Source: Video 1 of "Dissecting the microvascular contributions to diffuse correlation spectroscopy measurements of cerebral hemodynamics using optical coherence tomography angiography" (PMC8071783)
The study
The authors record blood flow in the somatosensory cortex of anaesthetised adult male C57BL/6J mice through a cranial window, using optical coherence tomography angiography (OCT-A) and diffuse correlation spectroscopy, while the opposite forelimb's median nerve is stimulated electrically.

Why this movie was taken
It is an example of the en face OCT-A survey used to choose where to record in each animal. It is a processed map, not a raw image: 25 x 25 pixels over 1 x 1 mm, signal summed over depth and averaged over 10 stimulus presentations. One lateral direction was sampled at only 10 positions and interpolated to 25. Colour is percent change in flow relative to the pre-stimulus baseline (first 4 s), from -10 (blue) to +10 (dark red). 65 frames, 0.46 s apart; the printed clock runs from -4.54 to 25.00 s. A label at lower left gives stimulus status; the pulse train lasts 4 s (12 pulses, 3 Hz). The current used is not stated.

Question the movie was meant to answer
Does flow change around forelimb stimulation, and if so where, when and in which direction?

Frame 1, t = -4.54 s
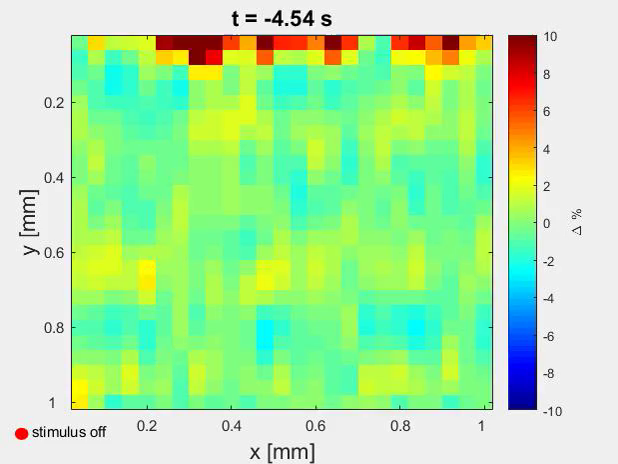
The cortex is at rest, and blood flow over most of this square millimetre of somatosensory cortex stays within about 2% of its pre-stimulus mean. Pial arterioles normally feed penetrating arterioles, which supply a dense capillary bed drained by venules. OCT-A gets its contrast from moving red blood cells, so this depth-summed map pools all these vessels and cannot tell which type changes.

The experiment probes neurovascular coupling. Median nerve volleys travel through the dorsal column nuclei and thalamus to the opposite forelimb cortex. In other work, active neurons, interneurons and astrocytes then release signals such as nitric oxide, prostaglandins and potassium. Arteriolar smooth muscle relaxes, the dilation spreads upstream through the endothelium, and flow rises within about a second, overshooting the oxygen demand.

Here the stimulus is off, and the scattered small rises and dips form no coherent focus. They probably mix measurement noise with spontaneous vasomotion left after averaging ten trials. The exception is a strip along one edge of the field, reaching 10% or more. It is thin, follows the scan border and precedes any stimulus, so it is more likely a scan-edge or motion effect than local hyperaemia. No responding territory can be identified yet.

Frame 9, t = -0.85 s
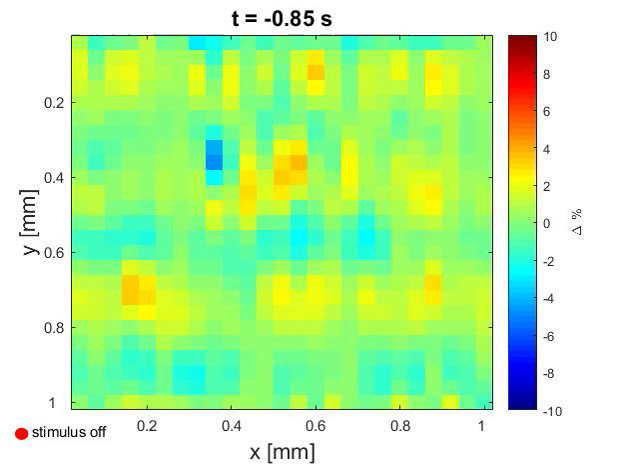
The cortex is still at rest, with no sustained or localised flow response before stimulation. The high edge strip vanished within one 0.46 s frame, too briefly for an arteriole to dilate and recover, which supports the scan-edge or motion reading. Because this window belongs to the baseline, that strip also inflates the edge's reference, which probably helps explain its slightly negative values now.

Most tissue stays within about 2 to 3% of baseline. A small patch near the middle now reads about 3 to 4% high, close to a spot about 5% low, but neither persisted from the preceding frames, so this is not early hyperaemia. Any evoked response must exceed this flicker or outlast it across neighbouring tissue.

Rises and dips now alternate in bands across the field. Vasomotion is usually slower and follows vessels, so bands like these more likely reflect line-by-line sampling of heartbeat, breathing or small brain movements.

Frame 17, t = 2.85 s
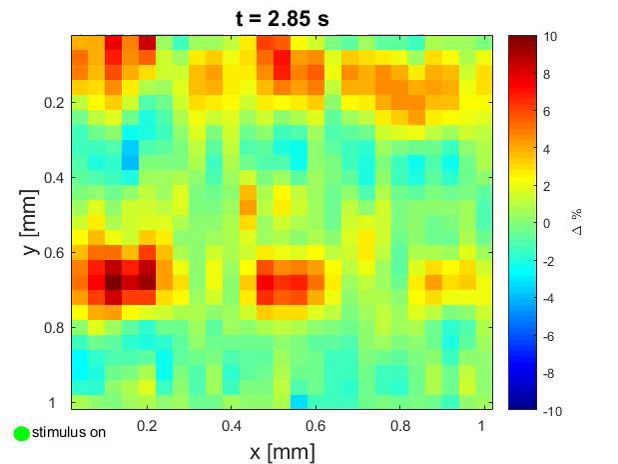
Forelimb input has now evoked functional hyperaemia. Blood flow climbs in discrete territories while the pulse train is still running, most likely because active neurons are relaxing the smooth muscle of nearby arterioles. The strongest territory reads about 4 to 5% high half a second into stimulation, 7 to 9% by 1.5 s, and about 10% now, the top of the scale. A neighbouring territory starts climbing at about the same time but more gradually, reaching about 7%, and a third, weaker one beyond it holds at about 4 to 5% at its highest. A band near one scan border rises early, to about 6 to 7% by 1 s, then stays patchy.

Persistence separates this from resting flicker, but the first two territories were already about 3% high on average just before onset. The strongest clearly exceeds that only from 1.5 s, so its true latency is uncertain. Tissue between territories rose by about 1.5% near 1 s, then returned to or slightly below baseline. That patchiness argues against a purely systemic pressure rise, and probably reflects where responsive vessels lie. All three territories centre on one sampled line, however, so their apparent width across lines is largely interpolation, and motion of that line may contribute. The small dips could be diverted blood or noise.

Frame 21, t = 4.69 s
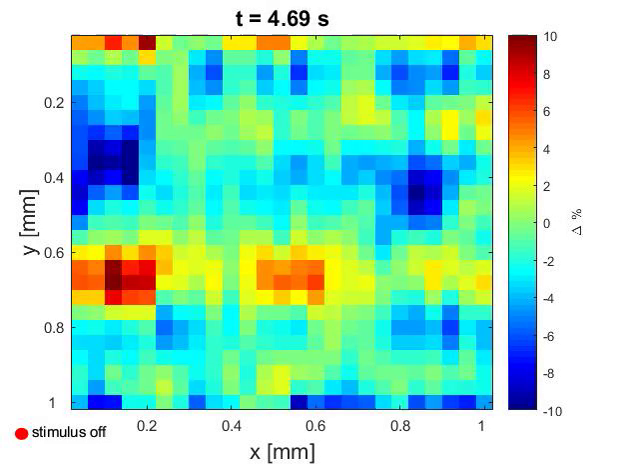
Hyperaemia is holding in the core of the responding cortex, while flow falls elsewhere. The strongest territory stays near 10%, the top of the scale, broadest around 3.8 s and narrowing by 4.7 s, just after the train. Its neighbour eases from about 7% to 6%, and most of the band near the scan border reverses to as low as about -7%, though its edge strip stays high.

The small dip beside the strongest territory, which I left open as possible noise, deepens progressively to about -10%. A second dip across the field also touches -10%, and the border opposite the variable band falls from about -2% to -4%. These decreases begin while stimulation continues, so they are not simply a post-stimulus undershoot. In other work, arterioles in forepaw cortex dilate, then constrict, constriction dominates around the active focus, and neuropeptide Y acting on Y1 receptors can drive it (PMC4933561). That could act here, as could blood diversion.

Intervening tissue also slips to about -1 to -3%, so a systemic, drift or motion-related change shared by the whole field may add to the local decreases.

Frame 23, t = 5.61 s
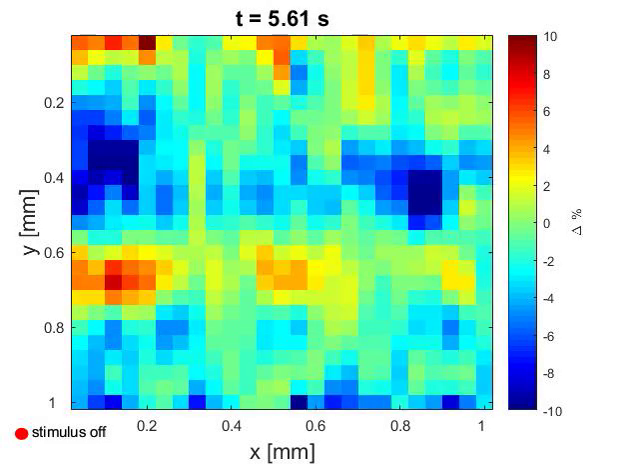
With the pulse train over, the hyperaemia is starting to resolve, while the areas of reduced flow keep deepening. The strongest territory holds a core near 10% until about 5.2 s, then falls to 8 to 9%, with its flanks dropping to about 5 to 6%. Its neighbour eases to about 4%. Probably the dilator signals are fading and arteriolar smooth muscle is regaining tone, which takes seconds rather than stopping with the last pulse.

The dip beside the strongest territory now sits at the scale's floor, -10%, over a wider core. The second also widens at the floor and spreads toward the middle, so their true depths are hidden. Simple diversion of blood should ease as hyperaemia fades, so this weakens that explanation. It better fits a constriction slower than dilation, as reported in forepaw cortex (PMC4933561), though drift could still contribute.

Most of the band near the scan border has returned close to baseline, so its earlier reversal was brief and probably not a sustained flow decrease.

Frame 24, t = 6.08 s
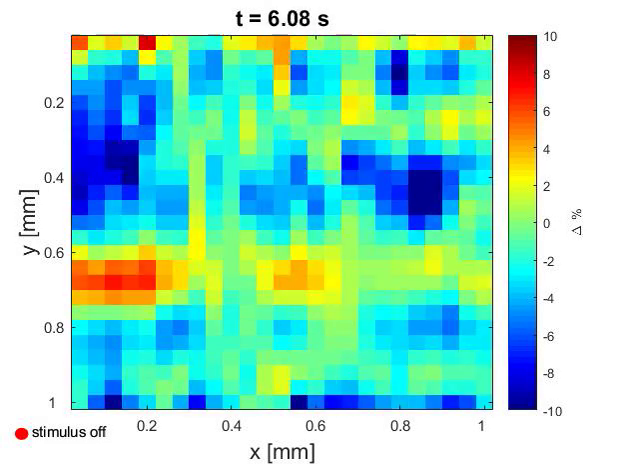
The hyperaemia is fading slowly about two seconds after the last pulse. The strongest territory loses its 8 to 9% peak and evens out near 7%, while its flanks are unchanged or about 1% higher, a rise within the flicker. Its neighbour holds near 4%. Dilation has probably outlasted the neuronal firing because dilator signals clear, and smooth muscle regains tone, over seconds.

Reduced flow persists without deepening uniformly. Beside the strongest territory, the core at the scale's floor shrinks, but the surrounding tissue falls to about -7 to -9% and milder decreases reach toward the scan border. The second dip stays at the floor. This outlasting of the stimulus fits sustained constriction, although drift remains possible.

Parts of the border band are low again, at about -4 to -6%, with one new spot near -10%. My last note dismissed its reversal too readily: the decrease may recur, but such rapid switching could equally be motion or sampling noise.

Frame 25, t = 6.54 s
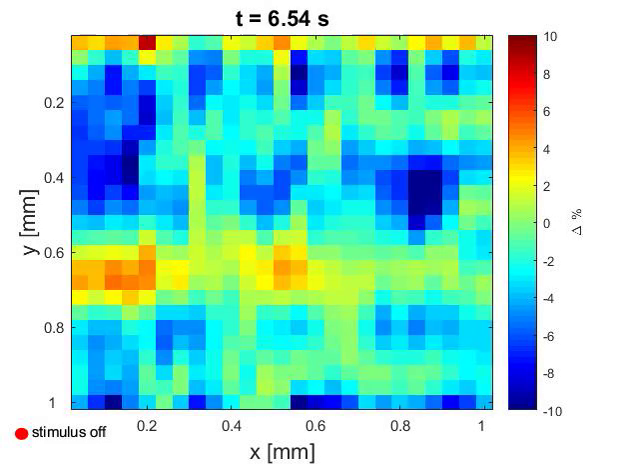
The hyperaemia is now fading steadily, about two and a half seconds after the pulse train ended. Flow in the strongest territory has dropped to about 4 to 5%, roughly half its level at 5.2 s, so my last note's "slowly" undersold this decline. Arteriolar smooth muscle is probably regaining tone as dilator signals clear. The neighbouring territory, always the weaker of the two, holds near 4% over a smaller core, so the two no longer differ much.

The dip beside the strongest territory starts to ease: its floor-level core shrinks to a sliver and its outer side recovers from about -8 to -6%. This leaves some room for diverted blood returning, but the second dip stays at the floor and only its extension toward the middle weakens. Different local constriction times could explain that.

Low spots along the border band deepen or persist, several near -8 to -10%. Repetition makes a real decrease likelier there, though regular spacing still suggests sampling or motion.

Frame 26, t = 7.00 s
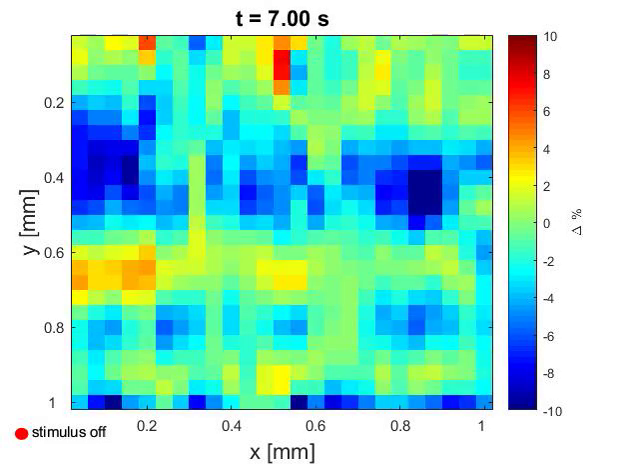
The hyperaemia is nearly spent three seconds after the pulse train, while reduced flow outlasts it. The strongest territory falls from about 4 to 5% to 3 to 4%, and its neighbour from about 4% to 3%, close to the resting flicker, as arterioles probably regain tone.

The dip beside the strongest territory has not recovered as my last note suggested: its side toward the scan border returns to between baseline and -4%, but its core reads about -8 to -10% over a wider area. The second dip stays at the floor, and a shallower one between them reaches about -7%. Decreases that persist as hyperaemia wanes fit lasting constriction better than diversion. They span at least two adjacent sampled lines, so a fault in a single line cannot explain them, although slow drift could.

Along the border band, the low spots jump to near or above baseline within 0.46 s, and one spot reaches about 8%. Arterioles rarely reverse so fast, so motion or sampling now seems likelier there than the real decrease I favoured.

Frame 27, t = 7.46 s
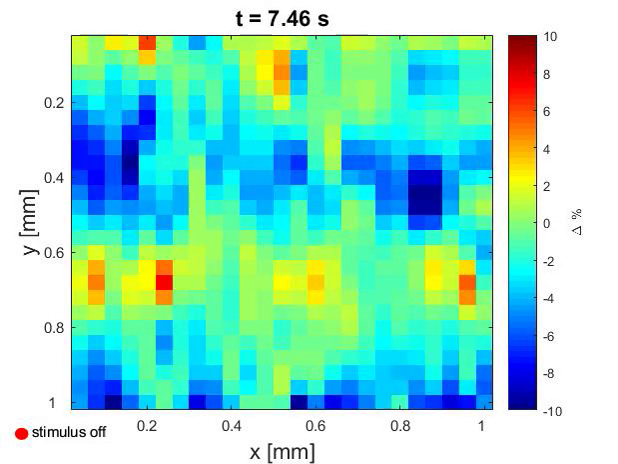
The last coherent hyperaemia is breaking up, three and a half seconds after the pulse train. Most of the strongest territory falls from 3 to 4% to about 0 to 2.5%, as expected if arteriolar smooth muscle has nearly regained resting tone; its neighbour still reads about 2 to 3%. Isolated spots jump to about 5 and 8% in or beside the strongest territory, and another to about 6% across the field. They lie in one sampled line and appear within 0.46 s, so they are probably noise or motion rather than renewed dilation.

The dip beside the strongest territory eases over much of its core to about -5 to -8%, leaving a narrow remnant near -10%, and the shallower dip between also weakens. The second dip stays at the floor. Constriction may be relaxing at different rates, but one frame cannot establish recovery.

Along the border opposite the variable band, flow has stayed about 4 to 5% low since 4.7 s and now spreads inward, where tissue drops from near baseline to about -3%. The border itself fell together with the dips, so it probably shares their cause; the sudden inward step alone could be motion.

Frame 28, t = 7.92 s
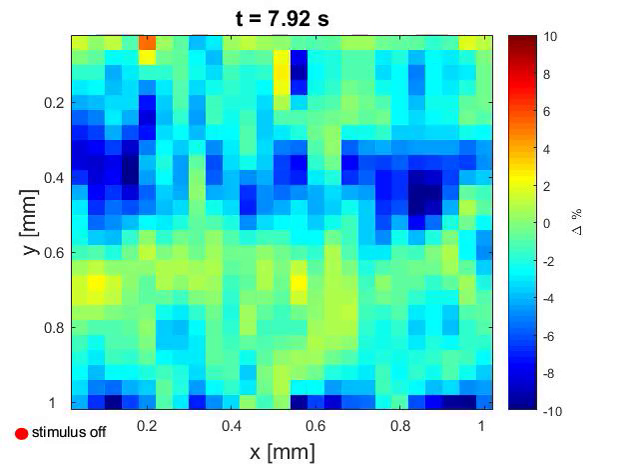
Four seconds after the pulse train, the responding cortex has essentially lost its hyperaemia, while the areas of reduced flow persist. The strongest territory sits mostly between baseline and 1 to 2% high, and its neighbour keeps only one spot above 2%, both within resting flicker, so arteriolar tone has probably returned close to its resting level. The isolated spots that reached 5 to 8% have gone or shrunk within one frame, supporting noise or motion over renewed dilation.

The dip beside the strongest territory returns to about -7 to -10% over much of its core, and the shallower dip between reaches about -7 to -8% again, so the easing in my last note was flicker rather than relaxing constriction. The second dip stays at the floor, its flanks near -6 to -8%. Decreases outlasting the hyperaemia further weaken simple diversion and leave prolonged constriction plausible, although over half the field is now more than 2% low, so systemic change or drift may contribute.

The opposite border remains low, near -10% in places. It has now been depressed for over three seconds alongside the dips, too long for a passing edge glitch.

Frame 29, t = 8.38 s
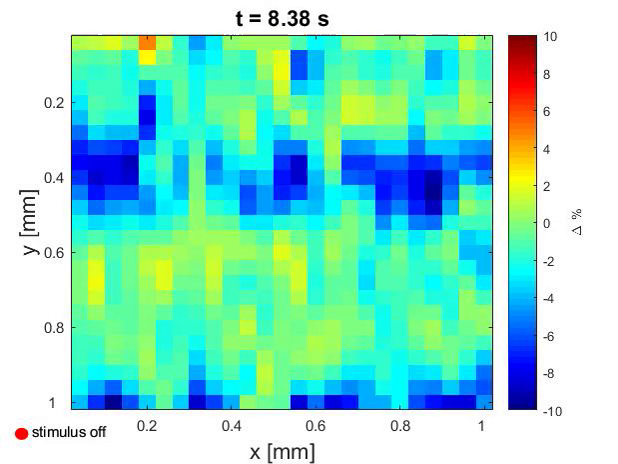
Blood flow stays reduced four and a half seconds after the pulse train, with only slight easing that does not yet exceed flicker. Around the dip beside the former strongest territory, tissue on both flanks rises from about -5 to -7% to about -2 to -5%, leaving a compact core near -7 to -9%. The second dip keeps only a small remnant at the floor, with much of its core near -7 to -9%. Averaged over each dip, the gain is only about half a percent. If constriction underlies these dips, arterioles may be relaxing first where it was weakest, but earlier easings reversed within a frame.

Some tissue toward the variable band also lifts from about -2% to near baseline, so fading drift could contribute. A uniform lift does not explain everything, because the shallower dip between reaches about -8 to -9% at its core.

The formerly hyperaemic cortex shows no renewed response, only spots near 2%. The opposite border stays near -5% on average, as it has since shortly after the train, so its decrease is lasting and follows the dips.

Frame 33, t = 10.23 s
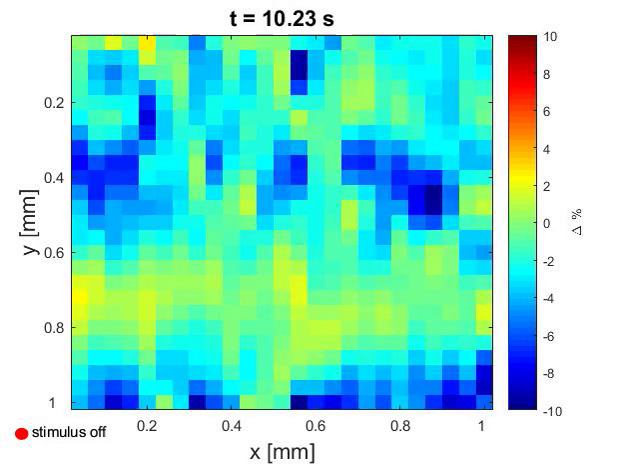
Flow in this cortex stays below baseline in the same places six seconds after the pulse train, and the dips relax only slightly. Averaged over each main dip, flow lifts by about 1%, from about -7% to -6%. In the second dip, much of the core rises from about -7 to -9% to -5 to -8%, but a remnant stays at the floor. The dip beside the former strongest territory fluctuates before reaching about -6 to -8% in its core, while its margins show little net change, at about -3 to -4%. Arterioles are probably relaxing slowly and unevenly, if constriction underlies the dips.

The first evoked territory briefly reached 3 to 4% at 9.8 s and fell to about 1 to 2% in the next frame, too short for a convincing renewed dilation.

Along the opposite border, low flow persists and spreads inward, reaching about -5 to -9% on one side. The edge has been low since the train ended, so the gradual spread is compatible with a lasting vascular decrease, though slow drift would look similar.

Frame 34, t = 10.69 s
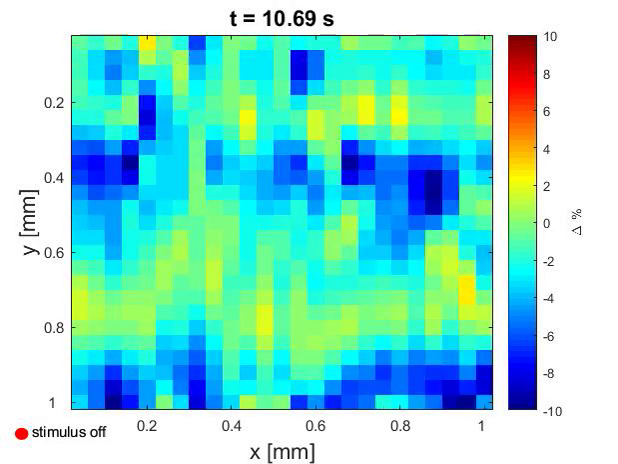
Nearly seven seconds after the pulse train, blood flow remains below baseline in the same places, without general recovery. In the dip beside the former strongest territory, one spot drops from about -7% to the scale's floor while the rest holds near -6 to -8%. The second dip keeps its remnant at the floor and regains another low core near -10%, with tissue between the cores easing to about -5%. The slow relaxation I suggested at 10.2 s is therefore not established. If constriction underlies the dips, resistance vessels are still narrowed, but uneven changes this fast mostly look like flicker on a lasting decrease.

Along the opposite border, low flow again reaches further inward, from about -3 to -5% to about -5 to -7% on one side. Continued growth makes a vascular decrease more plausible, though drift or an edge effect remains possible.

Separate spots near 2 to 3% share one row and appear within one frame, so they are probably noise rather than renewed hyperaemia.

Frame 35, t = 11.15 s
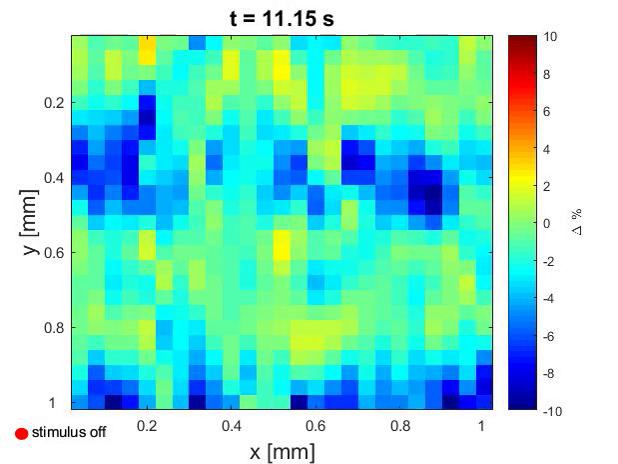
Just over seven seconds after the pulse train, the two main areas of reduced flow persist in place, while some tissue around them moves back toward baseline. The second dip keeps its core at the scale's floor, with adjoining tissue near -9%, but its flank toward the opposite border rises from about -4 or -5% to about -1 to -2%. In the dip beside the former strongest territory, the floor-level spot eases to about -8%, yet tissue on its inner side sinks from about -3 to -5%. If constriction underlies these dips, it remains strongest at the cores, and relaxation at the margins is not yet established.

Along the opposite border, the inward extension retreats from about -5 to -7% to about -3 to -5%, leaving the lowest values near the edge. The edge itself stays about 5% low, as it has since shortly after the train, so this retreat is flicker on a lasting decrease rather than evidence for a passing edge effect.

Scattered rises of about 1 to 3%, including a small patch in the variable band, stay within resting flicker and show no renewed hyperaemia.

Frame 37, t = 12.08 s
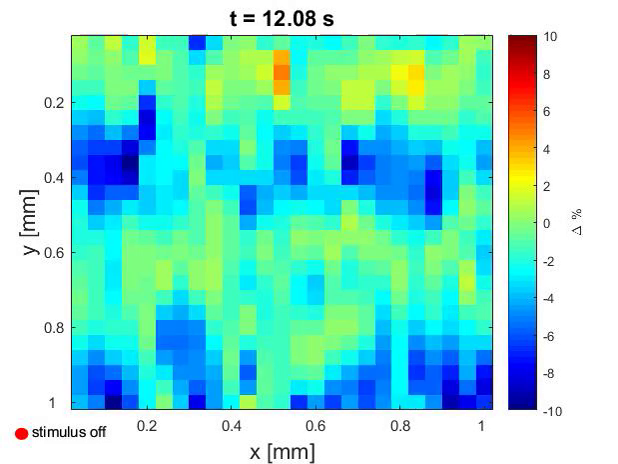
Eight seconds after the pulse train, blood flow remains below baseline in the same two main dips, without general recovery. The second dip loses its floor-level core, which rises in two steps from -10% to about -8%. Its other core still reads about -9%, though, and the tissue between sits near -5%. The dip beside the former strongest territory moves the opposite way, with one spot reaching about -10%. If prolonged constriction underlies these decreases, arterioles are not relaxing together, and neither shift yet exceeds earlier flicker.

Low flow along the opposite border spreads inward again, mostly in the last 0.46 s, including a patch near -5% roughly 0.2 mm from the edge. This involves more than one sampled line, so it is not a pure edge effect; the lasting border decrease is compatible with constriction or drift, while the sudden inward step suggests motion.

In the variable band, one narrow spot climbs steadily from about 2.5 to 5%. Persistence makes a local vessel change possible, but not renewed hyperaemia across the territory.

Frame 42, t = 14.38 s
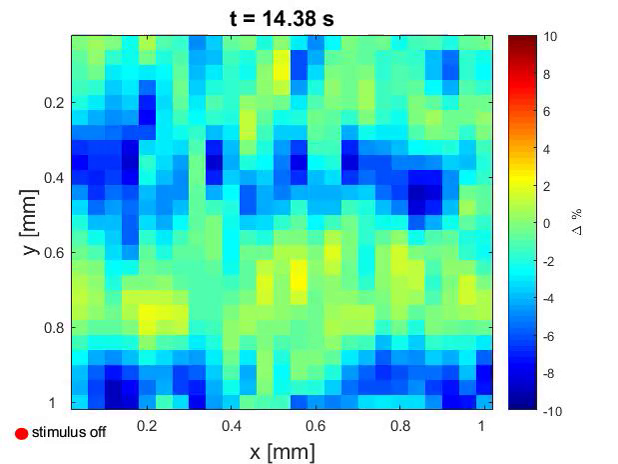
Ten seconds after the pulse train, reduced flow holds on a plateau, with no general deepening or recovery. Since 12.1 s the two main dips have averaged about -5.5 to -7% and only fluctuated, and no tissue now sits at the scale's floor. The second dip's outer core dips from about -8% to -9% in the latest frame, within that fluctuation, and the dip beside the former strongest territory still holds values near -9%. Milder decreases of about -4 to -6% extend further from it, away from the variable band. A separate low spot in the shallower dip flickers between about -7 and -9%. Arterial undershoots have been seen to outlast forepaw stimulation in anaesthetised mice, depending on physiology (PMC7317444), so arterioles may still be constricted, although slow drift from baseline remains possible.

Tissue between these dips and the opposite border lifts to about 0 to 2.5%, which argues against uniform drift. There, the inward patch near -5% returns to baseline or above, leaving low flow near the edge.

The steadily rising spot in the variable band vanished within one frame, then partly returned, so the local vessel change I allowed is now more likely noise or motion.

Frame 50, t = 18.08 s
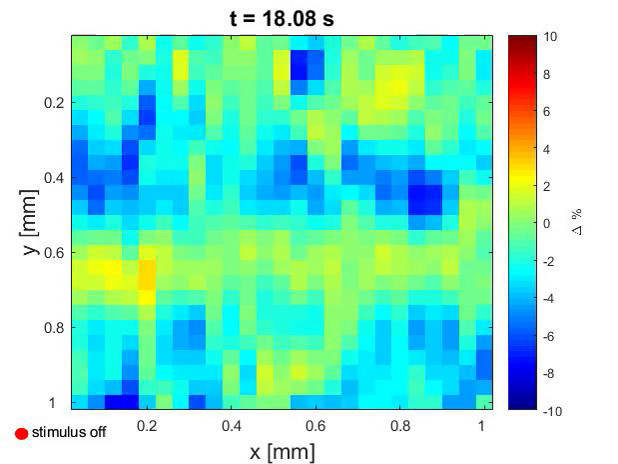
Fourteen seconds after the pulse train, the cortex's reduced flow begins a gradual partial recovery from its plateau. The dip beside the former strongest territory eases unevenly from about -8 or -9% to mostly -4 to -6%. The second dip's inner core lifts to about -5%, much of it in the last 0.46 s, while its outer core stays near -8%. The shallower dip also weakens after a brief plunge to near the floor. If constriction underlies these decreases, arterioles are probably relaxing at different rates; fading drift could look similar.

Tissue between the dips and the opposite border mostly stays near or slightly above baseline. The first evoked territory reads nearly 4% high at 17.6 s and about 3% now, too weak and brief to show renewed hyperaemia. The opposite border eases from about -4.5 to -3% on average, in step with the dips, although tissue further inward drops suddenly, which favours motion there.

In the variable band, the narrow spot climbs over about two seconds to 7%, then subsides to 2%. That reopens local vasomotion, which I discounted too readily. The low spot beside it deepens as this one fades, so the pair shift down together, which a disturbance of the whole sampled line could also produce.

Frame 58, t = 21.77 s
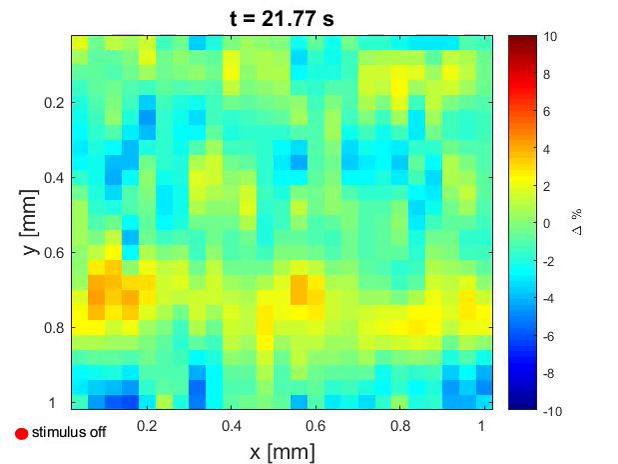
Nearly eighteen seconds after the pulse train, the reduced flow is recovering across all three dips, more convincingly than the earlier easings that reversed. The second dip's outer core rises from about -6% to -2 or -3%. The dip beside the first evoked territory lifts gradually to mostly -1 to -3%, with remnants near -4%. The shallower dip keeps one spot near -4%. Probably the constricted arterioles are relaxing, though fading drift would look similar.

Flow rises again in the strongest evoked territory, which holds about 4 to 6% high at its core for over three seconds, peaks near 7% at 20.8 s and now eases to about 4%. Its persistence makes a real flow increase plausible. This late after stimulation, spontaneous vasomotion is likelier than a new evoked response. The neighbouring evoked territory, on the same sampled line, flickers with it at about 2 to 5%, so a shared arteriolar supply is possible, but motion of that line could do the same.

The opposite border stays low in patches but has eased to about -2.5% on average, recovering slowly alongside the dips.

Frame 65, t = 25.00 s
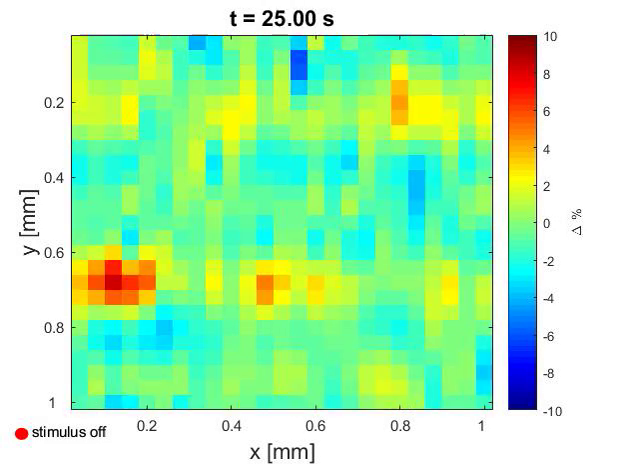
Twenty-one seconds after the pulse train, blood flow has returned close to baseline across most of the tissue. The dips flicker down to about -4 or -5% near 22.5 s, then settle mostly between baseline and -2%, with a narrow remnant near -4%. If arteriolar constriction caused them, it has largely relaxed.

The strongest evoked territory did not keep easing: its core swings between about 5 and 8% from frame to frame and ends at 8 to 9%, with its neighbour at about 5%. Their fixed places suggest a local vessel change, but spontaneous vasomotion should shrink when ten trials are averaged, so one dominant trial, drift or motion could contribute. Swings this fast in both territories favour motion for at least the flicker. Nearly matching the evoked peak, the rise warns that amplitude alone cannot identify hyperaemia.

The opposite border recovers gradually to about -1%, alongside the dips, which fits a shared cause better than an isolated edge effect.

Overall, stimulation was followed by a rapid local flow rise and a slower, more widespread decrease, though these maps cannot prove the latter vascular.

